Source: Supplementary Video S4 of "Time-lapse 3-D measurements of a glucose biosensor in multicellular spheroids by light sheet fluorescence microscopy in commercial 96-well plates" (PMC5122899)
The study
The authors adapt oblique plane light sheet microscopy to film living 3-D cultures in 96-well plates, and use it to follow a glucose biosensor in spheroids of human HEK293T cells.

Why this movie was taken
It is the full time-lapse of one plate, 16 spheroids in separate wells, all stably expressing the glucose FRET sensor FLII12Pglu-700µδ6 (ECFP-Citrine). Colour gives the FRET ratio (blue low, yellow high, scale 0 to 10), used as a readout of glucose inside cells, though the fluorophores also respond to pH; brightness gives sensitised acceptor emission. Each labelled well shows three slices through the spheroid centre: x-z (top), y-z (left) and x-y (bottom right). Rows, top to bottom: 0 mM glucose throughout; 25 mM glucose throughout; 0 mM, with 25 mM glucose added at t = 0; 25 mM glucose, with the glucose transport inhibitor phloretin (100 µM) added at t = 0. 24 volumes per well, about 10 min apart, t = -73 to 174 min. Scale bar 100 µm.

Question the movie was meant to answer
How does the FRET ratio vary across each spheroid and over time under the four conditions?

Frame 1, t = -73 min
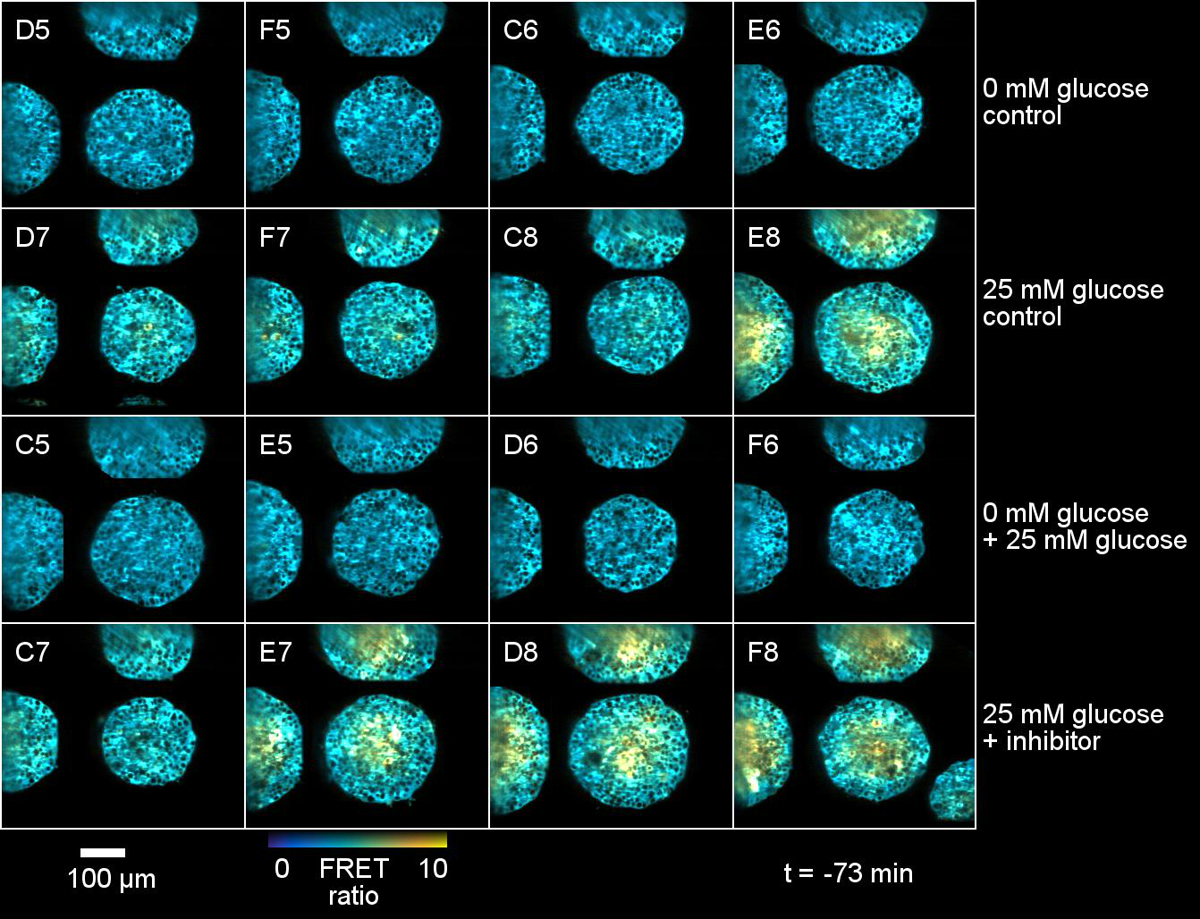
Each well holds a ball of HEK293T cells roughly 230-290 µm across, in which glucose must diffuse inward between cells before crossing their membranes. In HEK cells, facilitative GLUT carriers move glucose down its gradient and hexokinase phosphorylates it, so cytosolic glucose reflects the balance of supply, uptake and consumption. The sensor joins ECFP and Citrine through a bacterial glucose-binding protein, and glucose binding changes its shape and raises FRET. It fills the cytoplasm, and the dark round holes are probably nuclei that exclude it. The experiment will supply glucose to starved spheroids and block the carriers in fed ones.

Neither addition has been made yet. The eight glucose-free spheroids have a uniformly low ratio from rim to core, as expected if their sensor is largely unoccupied. The fed spheroids read higher, but unevenly: E8, E7, D8 and F8 have a high-ratio core inside a lower-ratio rim, while C7, D7, F7 and C8 are only modestly raised. The split follows size, because the four with strong cores are all above about 260 µm and the other four at or below 250 µm. Diffusion with consumption alone would predict the opposite gradient. Core cells, probably more so in larger spheroids, may consume glucose more slowly, or differ in pH. A purely depth-related optical effect is less likely, because similarly large starved spheroids such as C5 lack the high-ratio core.

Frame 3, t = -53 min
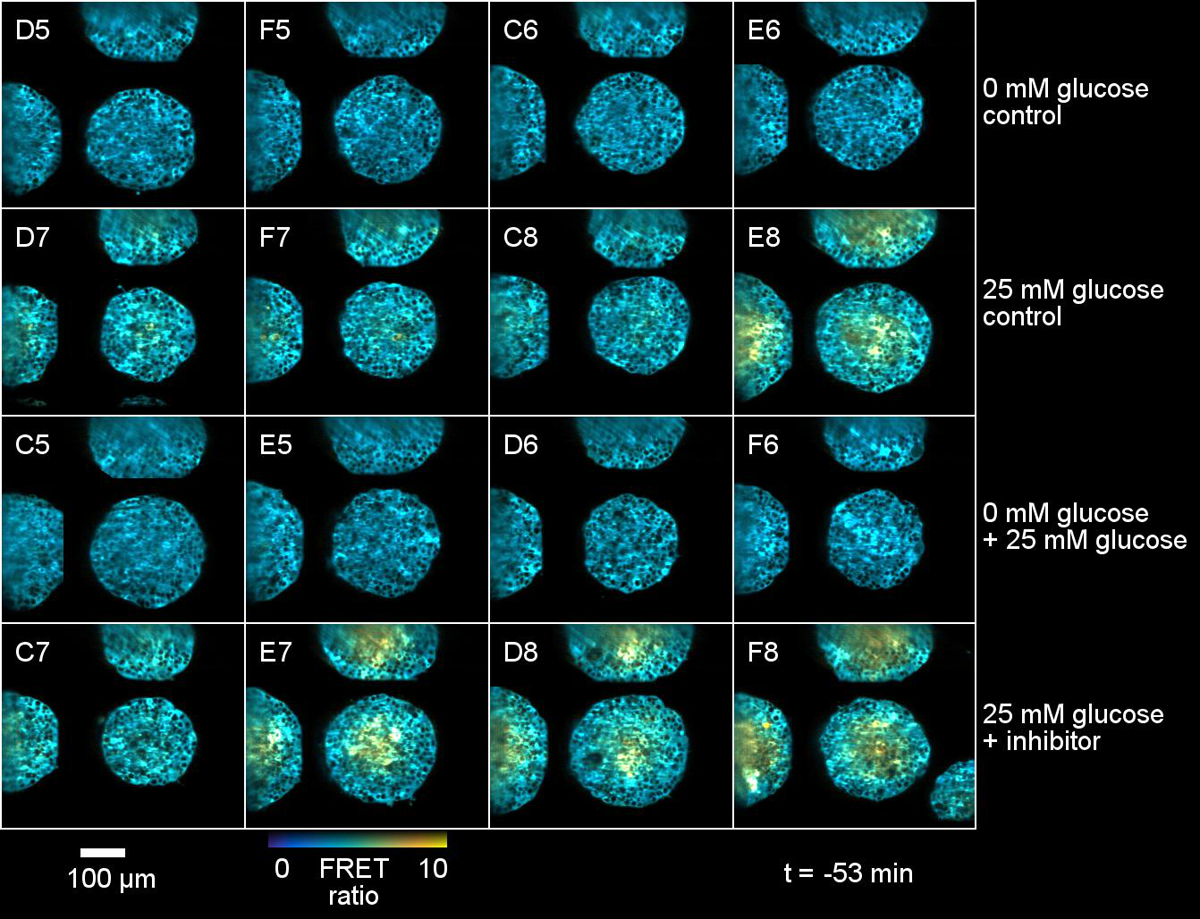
The spheroids keep their pattern of ratios, with the carriers still unblocked and no glucose added, but the fed cells are slowly losing signal. All eight glucose-free spheroids stay uniformly low, so no hidden glucose supply is filling their sensor. E8, E7, D8 and F8 keep high-ratio cores for 20 minutes, far longer than sugar takes to bind or leave the sensor. A lasting difference between core and rim cells, whether slower glucose use or a different pH, must therefore set their ratio.

The fed spheroids drift lower, in core cells as well as outer cells: the E8 and D8 cores lose about 0.4 on the ratio scale and F8, D7 and F7 about 0.2, while E7's core barely changes. Glucose-free cells lose no more than about 0.15. The fed cells may be drawing glucose down a little, but a small pH or temperature shift would look the same, as would Citrine bleaching, which costs a high ratio more; all wells also dim by about a tenth. Glucose-free C6 briefly read higher and then returned, so changes this small cannot be assigned to glucose.

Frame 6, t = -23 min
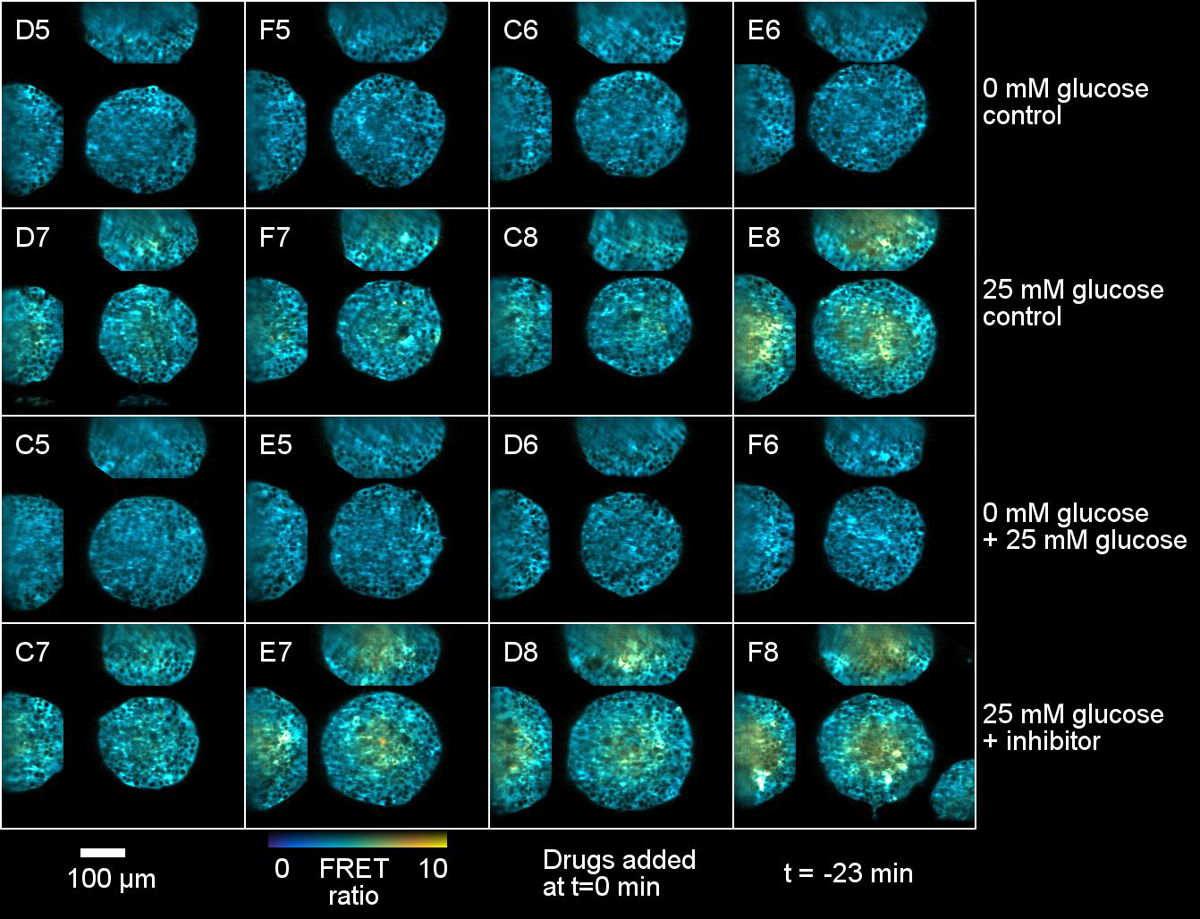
The fed spheroids still keep their internal difference in ratio, but their baseline is not fixed. E7's core falls by about 0.5 in all three slices while phloretin is still absent (the caption only announces the additions at t = 0), and D8's by almost 0.4, again in all three, so a shifted slice cannot explain either. F8 and E8 slip by 0.1-0.25, and the cores of all four large fed spheroids now read at least 0.5 below their first value. Core cells may be using glucose faster than it arrives, or temperature, pH or bleaching may be lowering the ratio; the movie cannot separate these. A fall after phloretin will therefore count only if it exceeds this pre-drug drift and that of the untreated fed wells.

Several x-y outlines widen too fast for cell growth, so the slice has shifted through the spheroids. In E7 this brings a tiny cluster into view at -33 and -23 min, reading well above the core cells around it before any drug is present.

The glucose-free cells remain uniformly low, leaving a clean baseline for glucose addition.

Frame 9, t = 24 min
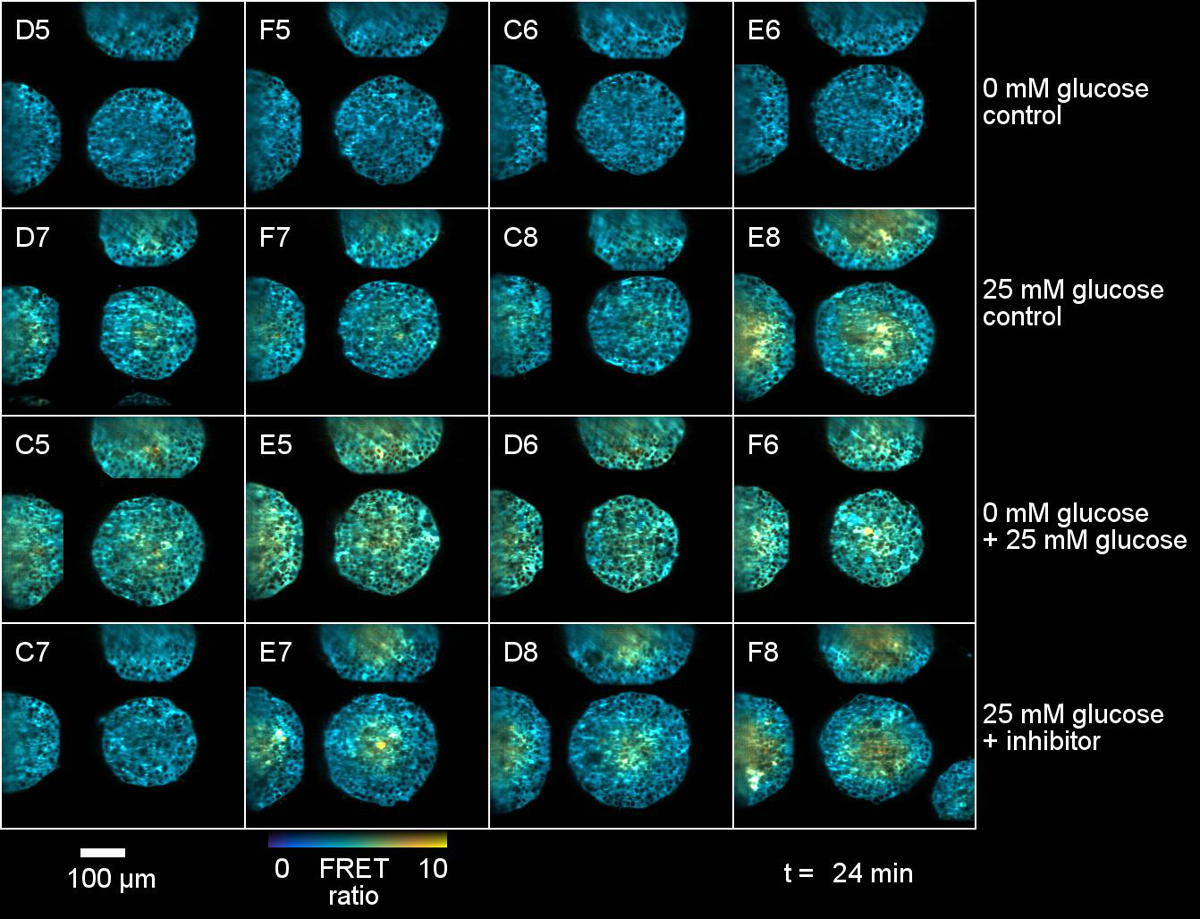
The starved spheroids are filling with glucose. All four given 25 mM read slightly higher at 4 min, but untouched wells rise too: the fed controls climb in rim and core through 4-14 min (E8's core by about 0.7) and two glucose-free wells edge up, then all sink back by 24 min. A brief temperature or pH disturbance when the plate was handled is likely. By 14 min the refed cells are far above any such shift, and rim and core have risen together without an inward front. By 24 min the core is already ahead, at about 5.3-5.6 against 4.7-5.1 in the rim. Sugar should diffuse across a spheroid this small within minutes, so the climb probably reflects mixing in the well and the balance of GLUT entry against hexokinase use. Their outer cells exceed those of fed controls, perhaps because phosphorylation is still slow after starvation, or because pH differs.

Phloretin probably does the reverse: with entry blocked, hexokinase drains the remaining glucose. The cores of E7, D8 and F8 first share the plate-wide rise, including E7's apparent recovery from its pre-drug decline. By 24 min the rims of all four have sunk 0.25-0.4 below their pre-drug level, whereas untreated fed rims are merely back at theirs. C7 falls nearly to starved levels. The cores of E7, D8 and F8 have only returned to their pre-drug values. Slow core consumption would fit, as would limited phloretin penetration or a pH difference.

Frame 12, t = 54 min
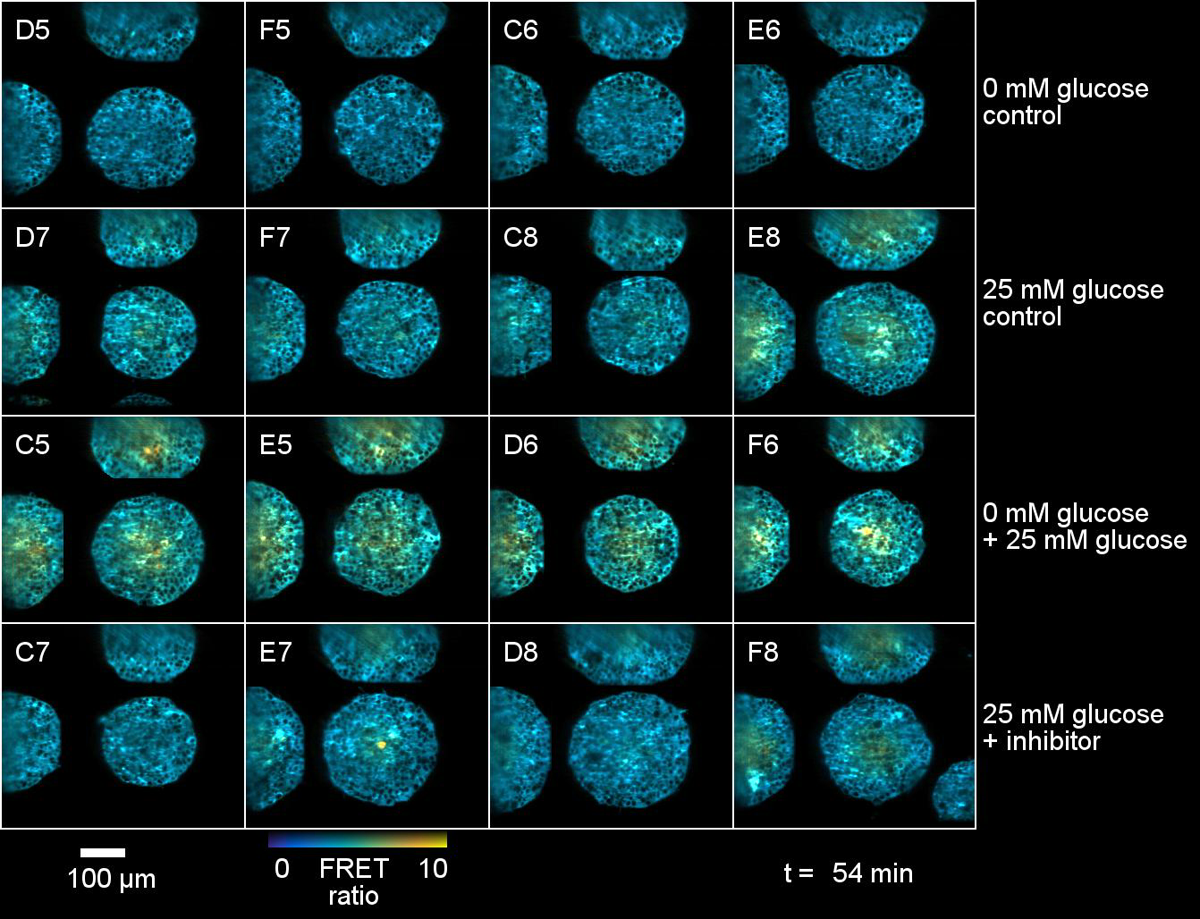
Phloretin-treated cells keep losing glucose, and the loss has now reached the core. The rims have bottomed out, while the D8 core falls to almost starved levels in all three slices, so a shifted slice cannot explain it. F8's core loses about as much, roughly 1 on the ratio scale, but started higher and still stands out. E7's core shrinks to one small persistent spot, perhaps cells that metabolise little. E8 keeps a clear core without drug despite losing about 0.6 as the plate settles, so part of the loss in treated wells is not the drug's. The rim-then-core order fits slower core consumption or delayed drug entry. The core signal drains, so it is probably mostly glucose. Phloretin also makes lactate build up in HEK293 cells, but it was reported to shift pH by less than 0.2 units (PMC3582500), and the purified sensor is largely unaffected by pH (PMC6879884), so acidification is probably a smaller contributor.

In the refed spheroids, filling has given way to redistribution. The outer cells of all four decline by 0.3-0.5, more than in fed controls, while their cores hold or rise slightly, so the difference between core and rim widens. These spheroids were uniform when starved, so the core-high pattern develops after glucose arrives. Outer cells, better oxygenated, may be restarting hexokinase and glycolysis faster, though acidification is possible. Glucose-free controls stay flat.

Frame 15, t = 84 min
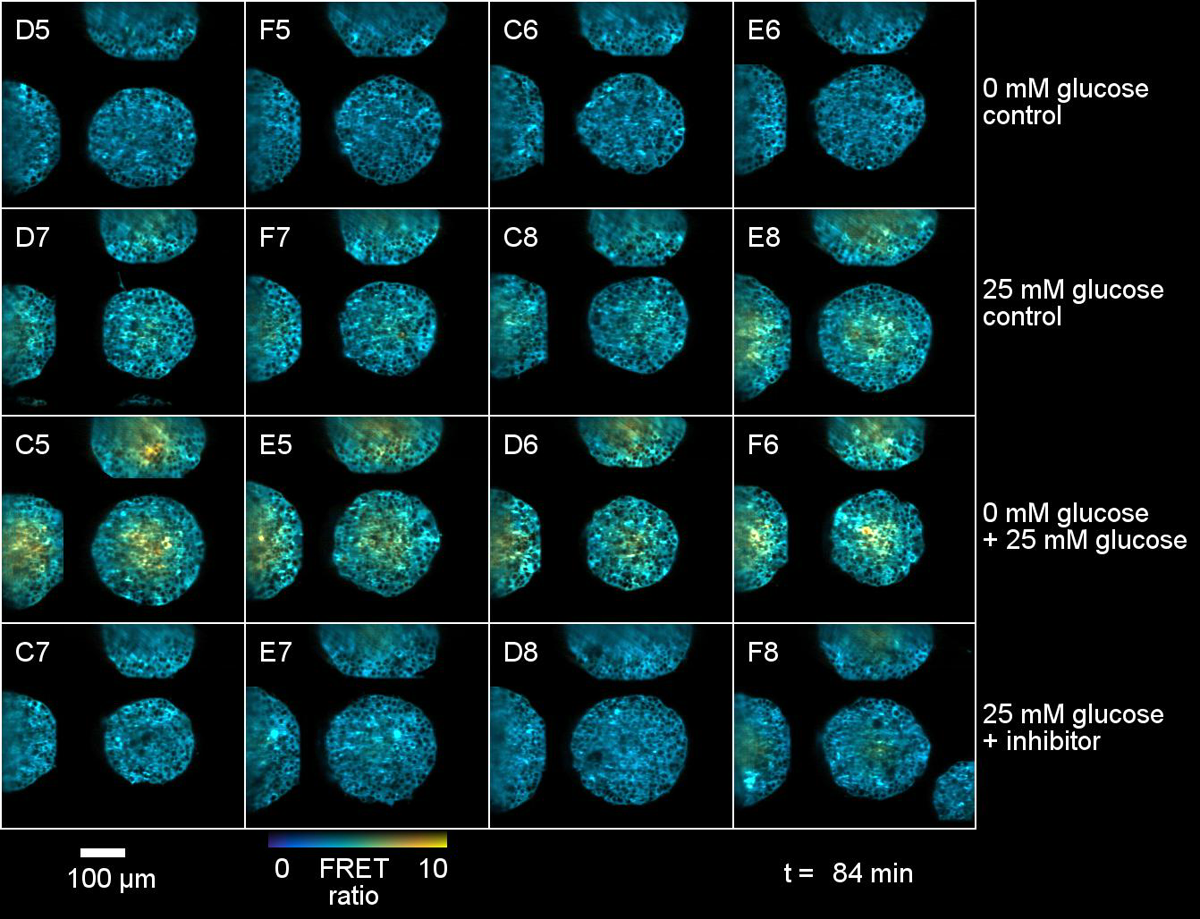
The phloretin-treated cells are approaching a new low state. C7 and D8 stay near the starved level, as expected if hexokinase has used most of the glucose that blocked GLUTs no longer replace. F8's core keeps fading slowly, so its last pool is still draining. E7's bright spot has not emptied: it is missing at 64 and 84 min, when the x-y outline is narrowest, and intact at 74 min, when the slice has shifted back. A few cells holding a high ratio while their neighbours drain are probably metabolically inactive, or carry a sensor signal that no longer follows glucose.

The refed spheroids hold their glucose, with the rim-low, core-high pattern intact. C5's core strengthens by about 0.4 in all three slices, whereas E5, D6 and F6 rise only slightly, suggesting that entry and consumption are nearly balanced there. E8 keeps its core without drug, and the glucose-free controls stay flat, so a plate-wide sensor drift is unlikely.

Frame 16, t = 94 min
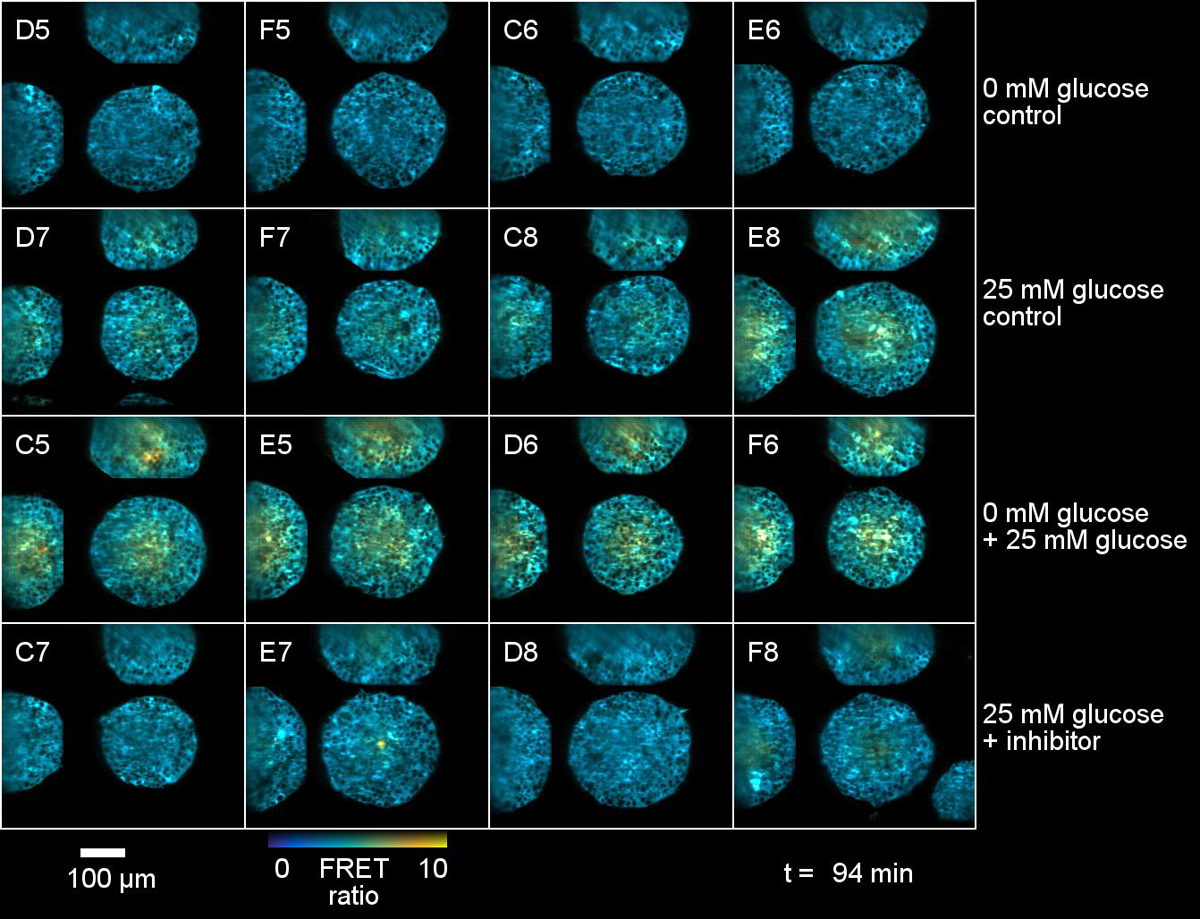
Most spheroids are now close to steady state, but C5's core cells lose part of their recent gain within these 10 minutes. C5's core ratio drops by about 0.45 in all three slices, and through the whole depth of its core, so a shifted slice cannot explain it. Its rise before this was therefore a transient peak, with hexokinase perhaps overtaking entry for a while, or with a brief pH change. The core still stands well above the rim, and E5, D6 and F6 hold theirs.

C7 and D8 stay near the starved level despite 25 mM glucose outside. The "700µ" in the sensor's name refers to its roughly 0.7 mM affinity, so if pH is not dominating, cytosolic glucose there is probably well below that. Phloretin need not block every GLUT; any remaining entry only has to be slower than hexokinase can consume. F8 keeps a faint core, whose last pool drains very slowly over this interval.

E7's spot is back in x-y almost as high as before while its neighbours stay low. A pool refilling in one small cluster under transport block is unlikely, which supports slice shift and cells whose sensor no longer follows glucose. Both control groups hold.

